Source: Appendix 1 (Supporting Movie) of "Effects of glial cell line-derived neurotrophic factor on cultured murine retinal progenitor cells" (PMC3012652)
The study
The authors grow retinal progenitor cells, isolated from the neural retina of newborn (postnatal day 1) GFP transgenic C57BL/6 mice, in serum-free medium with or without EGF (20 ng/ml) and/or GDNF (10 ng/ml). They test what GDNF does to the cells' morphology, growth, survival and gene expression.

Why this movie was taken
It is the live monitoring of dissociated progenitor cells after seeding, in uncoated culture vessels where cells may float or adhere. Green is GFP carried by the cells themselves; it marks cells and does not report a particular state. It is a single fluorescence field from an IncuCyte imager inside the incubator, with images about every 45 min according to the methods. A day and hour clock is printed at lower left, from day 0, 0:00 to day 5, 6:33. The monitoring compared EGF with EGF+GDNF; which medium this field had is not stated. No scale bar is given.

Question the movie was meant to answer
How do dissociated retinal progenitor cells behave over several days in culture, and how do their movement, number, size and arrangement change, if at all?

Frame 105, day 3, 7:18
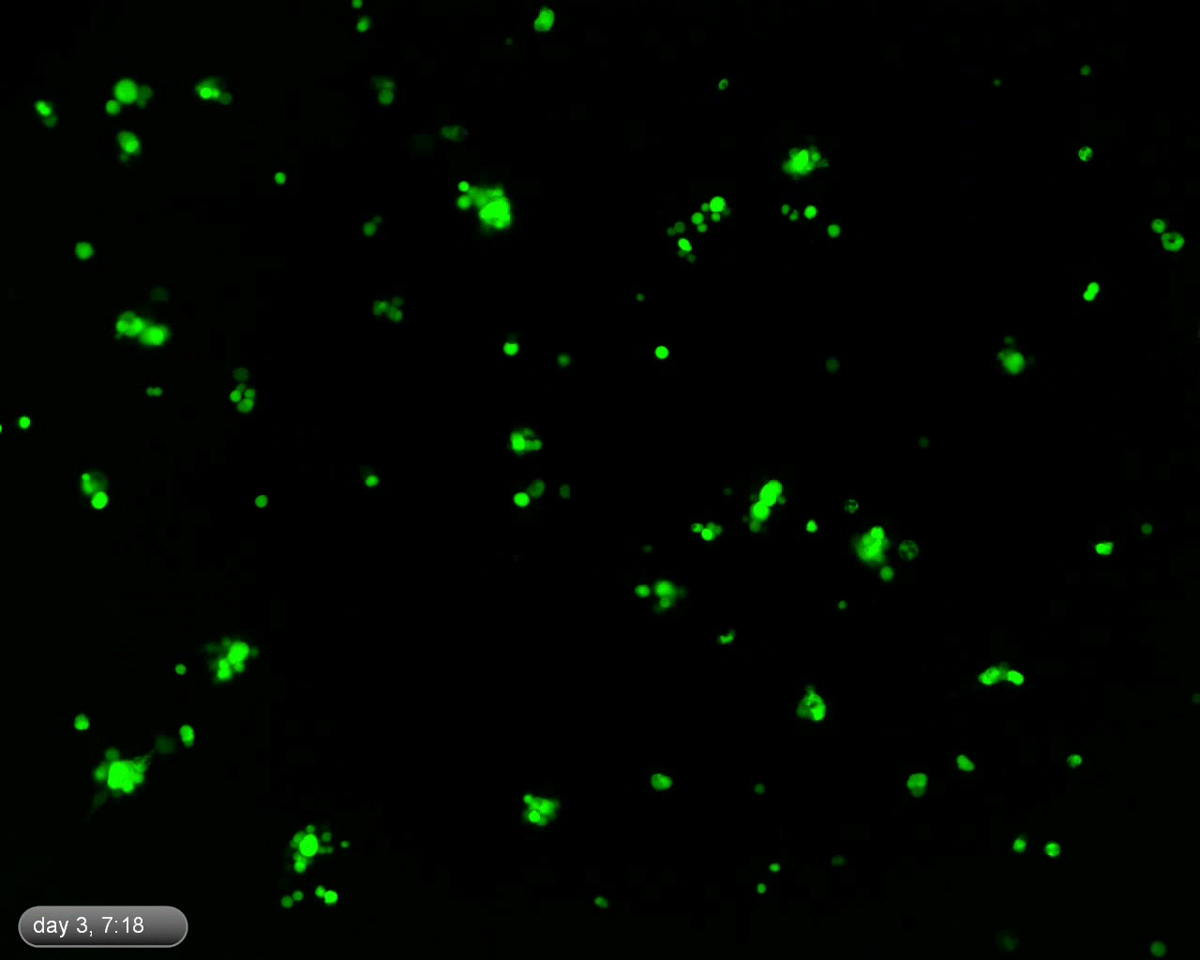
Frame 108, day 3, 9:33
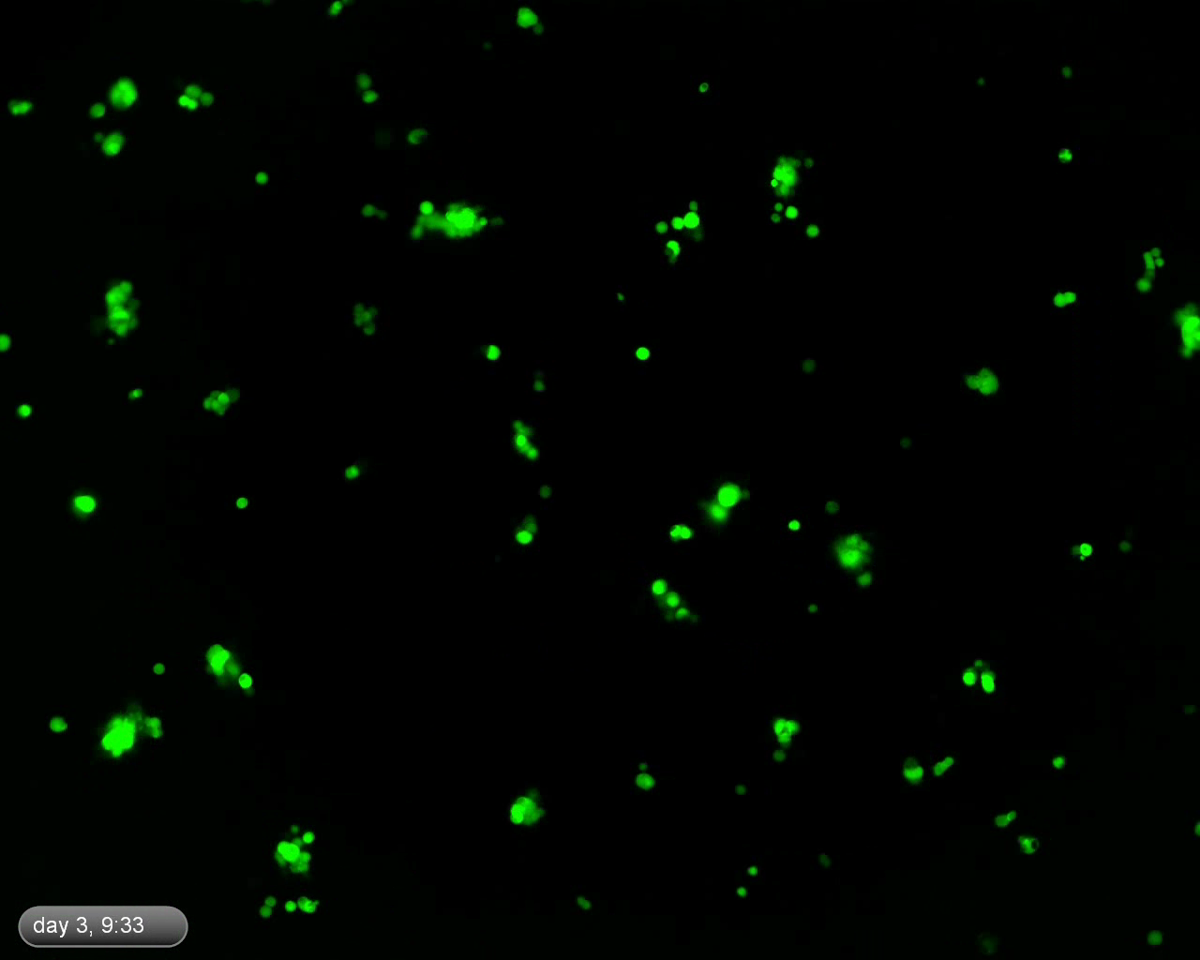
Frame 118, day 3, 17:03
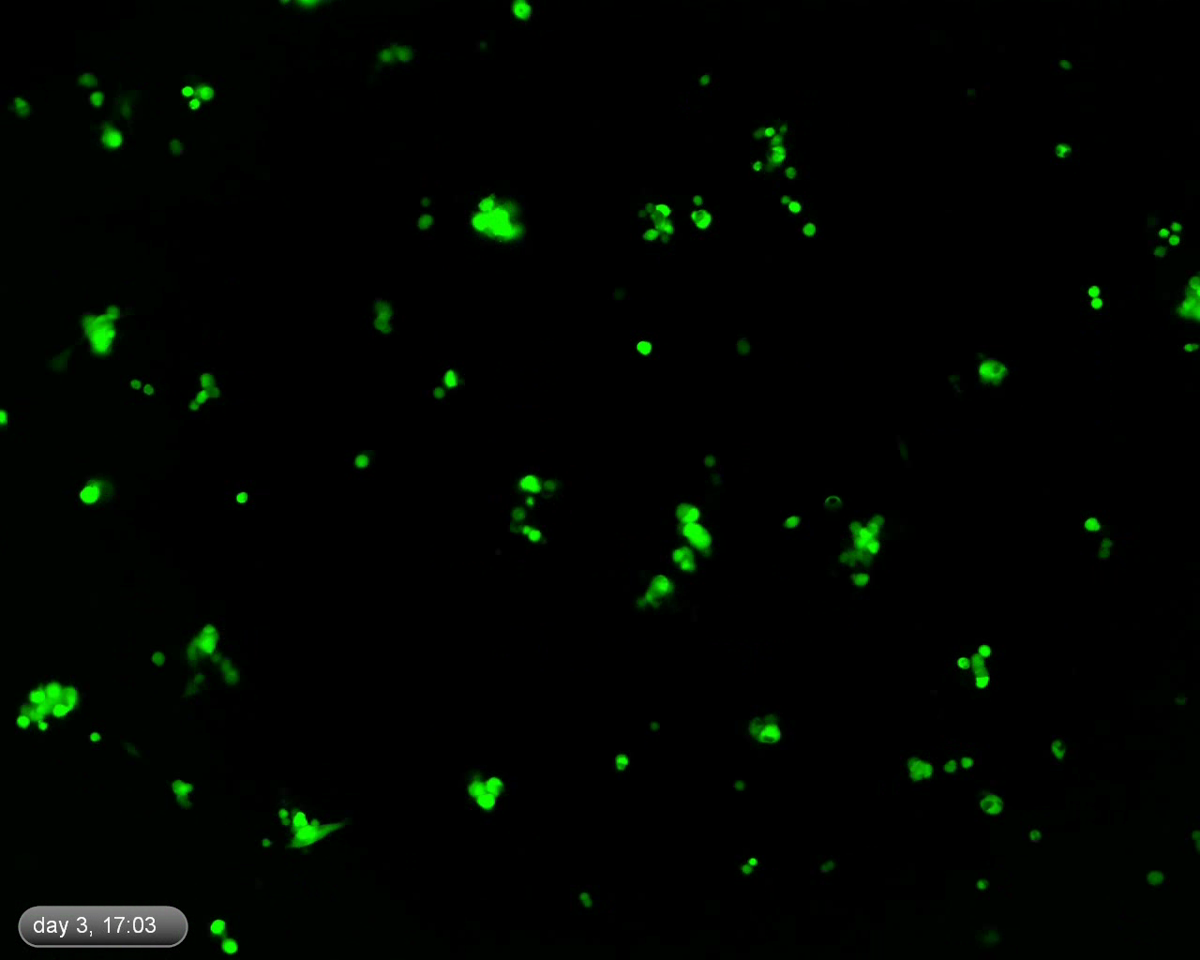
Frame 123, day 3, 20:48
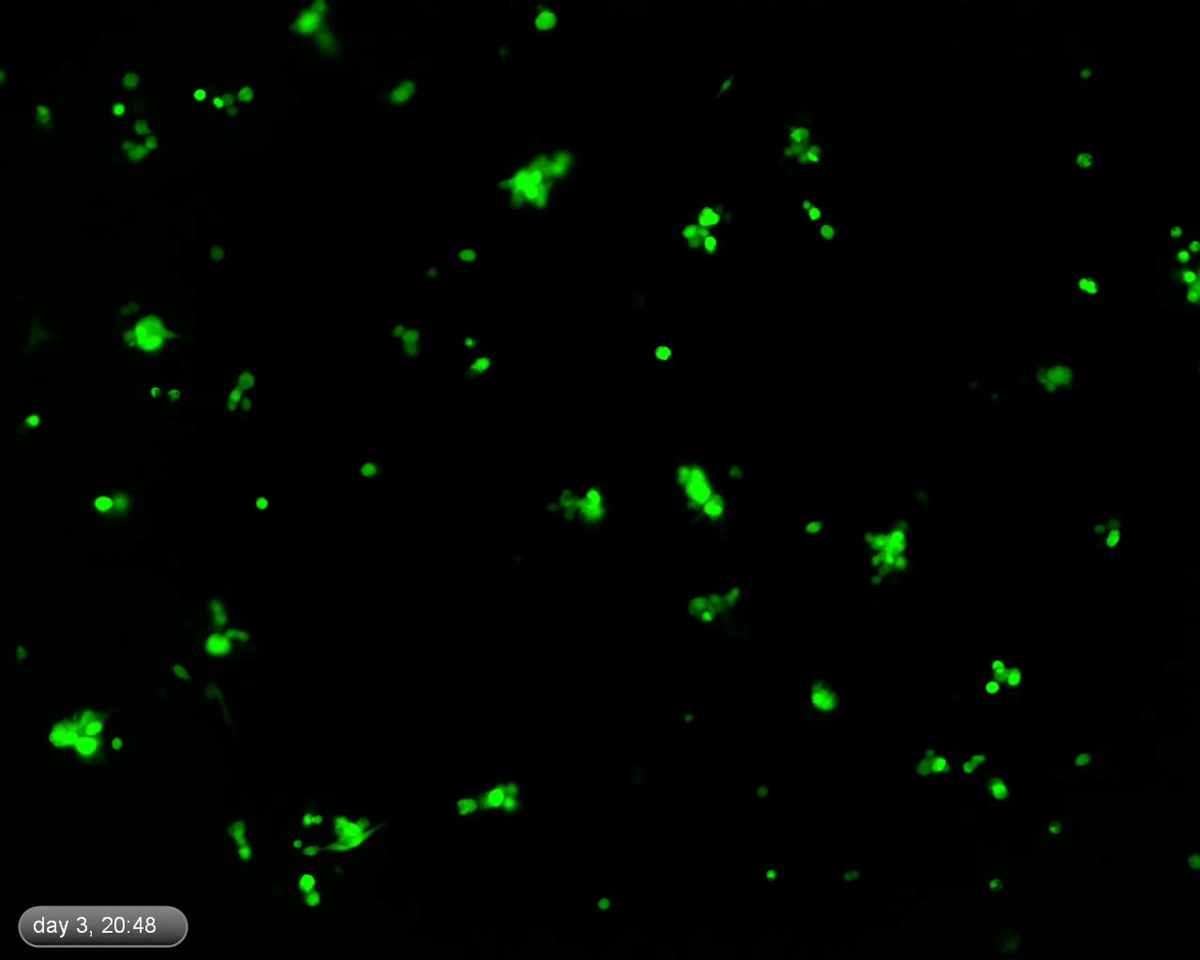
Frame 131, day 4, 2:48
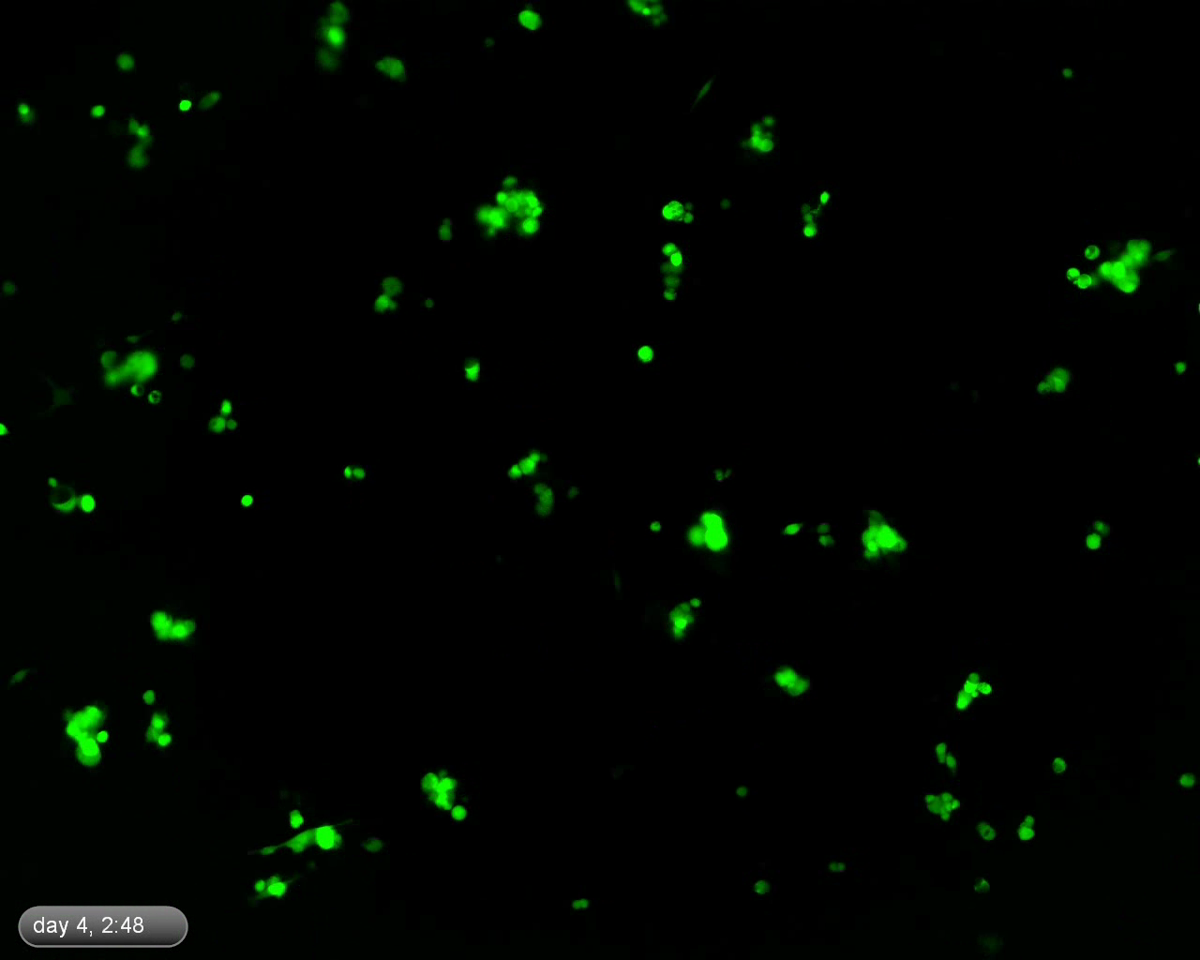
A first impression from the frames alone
Asymmetric groups appear to rotate or swing as units. Seen: the tail of the fused mass points in several different directions in turn, and the lower-left dumbbell changes its long axis by roughly a right angle between day 4, 17:03 and 19:18 while both lobes stay joined. Known: cohesive cell pairs and spheroids in other systems can rotate collectively through coordinated crawling. Inference: the groups may carry a rotational mode of motility, which would bring different faces into contact with neighbours and help capture or loss of cells. Repeated withdrawal and re-extension of different lobes, or passive tumbling of poorly attached groups, could look the same at 45 min sampling.

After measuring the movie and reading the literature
Clumps change direction, but show no lasting spin
Two lopsided clumps of mouse retinal progenitor cells do point in new directions between pictures taken 45 minutes apart, but in the 30 clump tracks measured in this one movie the turns go either way no differently from chance, so a lasting spin is not shown and the cause of the turning is untested.

First, the limits. The tests that would settle cause (faster imaging, nuclear labels, inhibitors) cannot be run, there is no second movie, and the test of persistent turning came out against rotation.

Dissociated retinal progenitor cells here gather into lobed clumps. The first reader saw two lopsided clumps point in different directions and suggested that they rotate as units.

The observation is confirmed in both. The upper mass has a tail that sweeps a net 282 deg counter-clockwise from frame 107 to 114, with 6 of 7 steps one way. The lower-left dumbbell holds its axis for hours, then turns 104 deg between day 4, 17:03 and 19:18, of which 82 deg is in one interval. The field jitters only by translation, and nearly still thin objects keep their axis.

A rotational mode is not supported. Over 30 tracks and 211 steps, directionality is 0.34 against a null of 0.39 (p=0.85), while injected noisy turning of 15 deg per step is detected. Four of 30 tracks turn mostly one way; chance gives 4.2. The upper mass looks striking alone (p=0.05) but, as the best of 30, has p=0.50. Turning of almost exactly a half turn per frame could still hide. Neighbours do not turn together (0.49 of 977 pairs), and an injected shared turn would have shown, so common flow is unlikely.

Whether clumps turn bodily or rearrange their lobes is mostly undecided. Successive cores seldom match better than unrelated cores: 3 of 10 intervals exceed the 95th percentile, and one of those disagrees with its tail. With tails masked, cores rarely follow them. The upper mass also absorbs its tail. Groups that shift more turn more (Spearman 0.45-0.58), which fits either loose bodies or reshaping.

Before the dumbbell's swing the clock skips, the field jumps and a nearby group vanishes. Handling is tempting as a trigger, but other groups did not turn significantly more afterwards (n=34, p=0.12), so it stays unproved.

I conclude that in this field clumps reorient irregularly. Loose attachment with tumbling, crawling or reshaping is an inference (about 60%), not a demonstration.

The source paper describes floating or adherent cells and sphere movement that lessens; no mention of turning was found, and Figs 2, 3 and 4 do not show it. The nearest opened paper, PMC3367915, already describes motile, fusing neurospheres. Little is new beyond the measurement, and interest is low.

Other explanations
1) Sustained active rotation. About 5%. For: A's run, uncorrected p=0.05. Against: family-wise p=0.50 and no directionality in 30 tracks. Limit: steady turning near 100 deg per frame (directionality 0.43) or near 170 deg per frame (0.49, median axis step 19 deg) would escape this axis test; the first would give large median steps (69 deg) unlike the real 21, the second would not. Rotation by about a half turn per frame is therefore not excluded by the axis data, though A's polar tail steps are about 50 deg.
2) Lobes withdraw and re-extend over a still core. About 20% as the main cause. For: masked cores rarely follow the tail; mirror-image fits nearly equal true fits and sometimes beat them; A absorbs its tail by frames 118-120. Against: A's tail stays continuous through frames 108-112.
3) Common flow or shaking. About 5%. Neighbours turn in the same sense in 21 of 52 pairs <150 px (p=0.21), 69 of 153 at 150-300 px (p=0.26), 0.50 beyond; overall 0.49 of 977 pairs. An injected common 20 deg turn raises this to 0.62, so the test works for shared turns of that size.
4) Vessel handling loosened the dumbbell. Undecided. For: clock skip 14:48 to 17:03, field jump of about 37 px, background change and loss of a bright group between frames 147 and 148; the swing comes within 1.5 h. Against: groups in intervals 148-152 did not turn significantly more (median 28 vs 21 deg, n=34, p=0.12), nor after the earlier skip at 93-94 (12 vs 20 deg, n=20, p=0.56).
5) Imaging artefact. About 2%. Jitter is translation only and still objects keep their axis.

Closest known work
Nearest opened: PMC3367915 (opened at passages), neural stem cell and neurosphere adhesion by optical trap. It summarises earlier time-lapse work in which neurospheres are highly motile, move spontaneously (propelled in part by beating surface processes) and fuse when moved. Same: motile, fusing neural progenitor aggregates. Differs: not retinal; the passages read give no orientation series of free aggregates. The primary papers it cites were not opened.
PMC3012652 (source, opened): same movie; movement and adherence, no turning found.
PMC8491951 (opened at passages): cohesive MDA-MB-231 doublets rotate about 7 times in 900 min with abrupt reversals, as position swapping. Differs: two to four adherent resolved cells, robust rotation.
PMC9943890 (opened, abstract passages): T84 epithelial colonies rotate without confinement. Differs: adherent colonies.
PMC5382290 (opened at passages): border cell clusters run or rotate. Differs: in vivo, 3D.
PMC10107647 (not opened; search text only): non-adherent tissues are often rotated in 3D during imaging.
What is left as new: only a measured record of undirected reorientation in retinal progenitor aggregates, in one field.

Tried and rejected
Reading A's run as evidence of rotation: dropped after the family-wise test (p=0.50). Handling as a general trigger: not supported (p=0.12 and 0.56). Rigid whole-mass registration: mirror images fit nearly as well. Core-only registration: recovers synthetic rotations but real matches overlap the unrelated-core null. Phase-correlation drift: replaced by small-object voting. Sharpness as a tilt measure: no clean trend. A check failed with a syntax error and gave no result. Searches for rotating neurospheres or retinal aggregates found no direct report, in open papers only. Not possible here: myosin or Rac inhibition, nuclear labels, 2-5 min imaging.

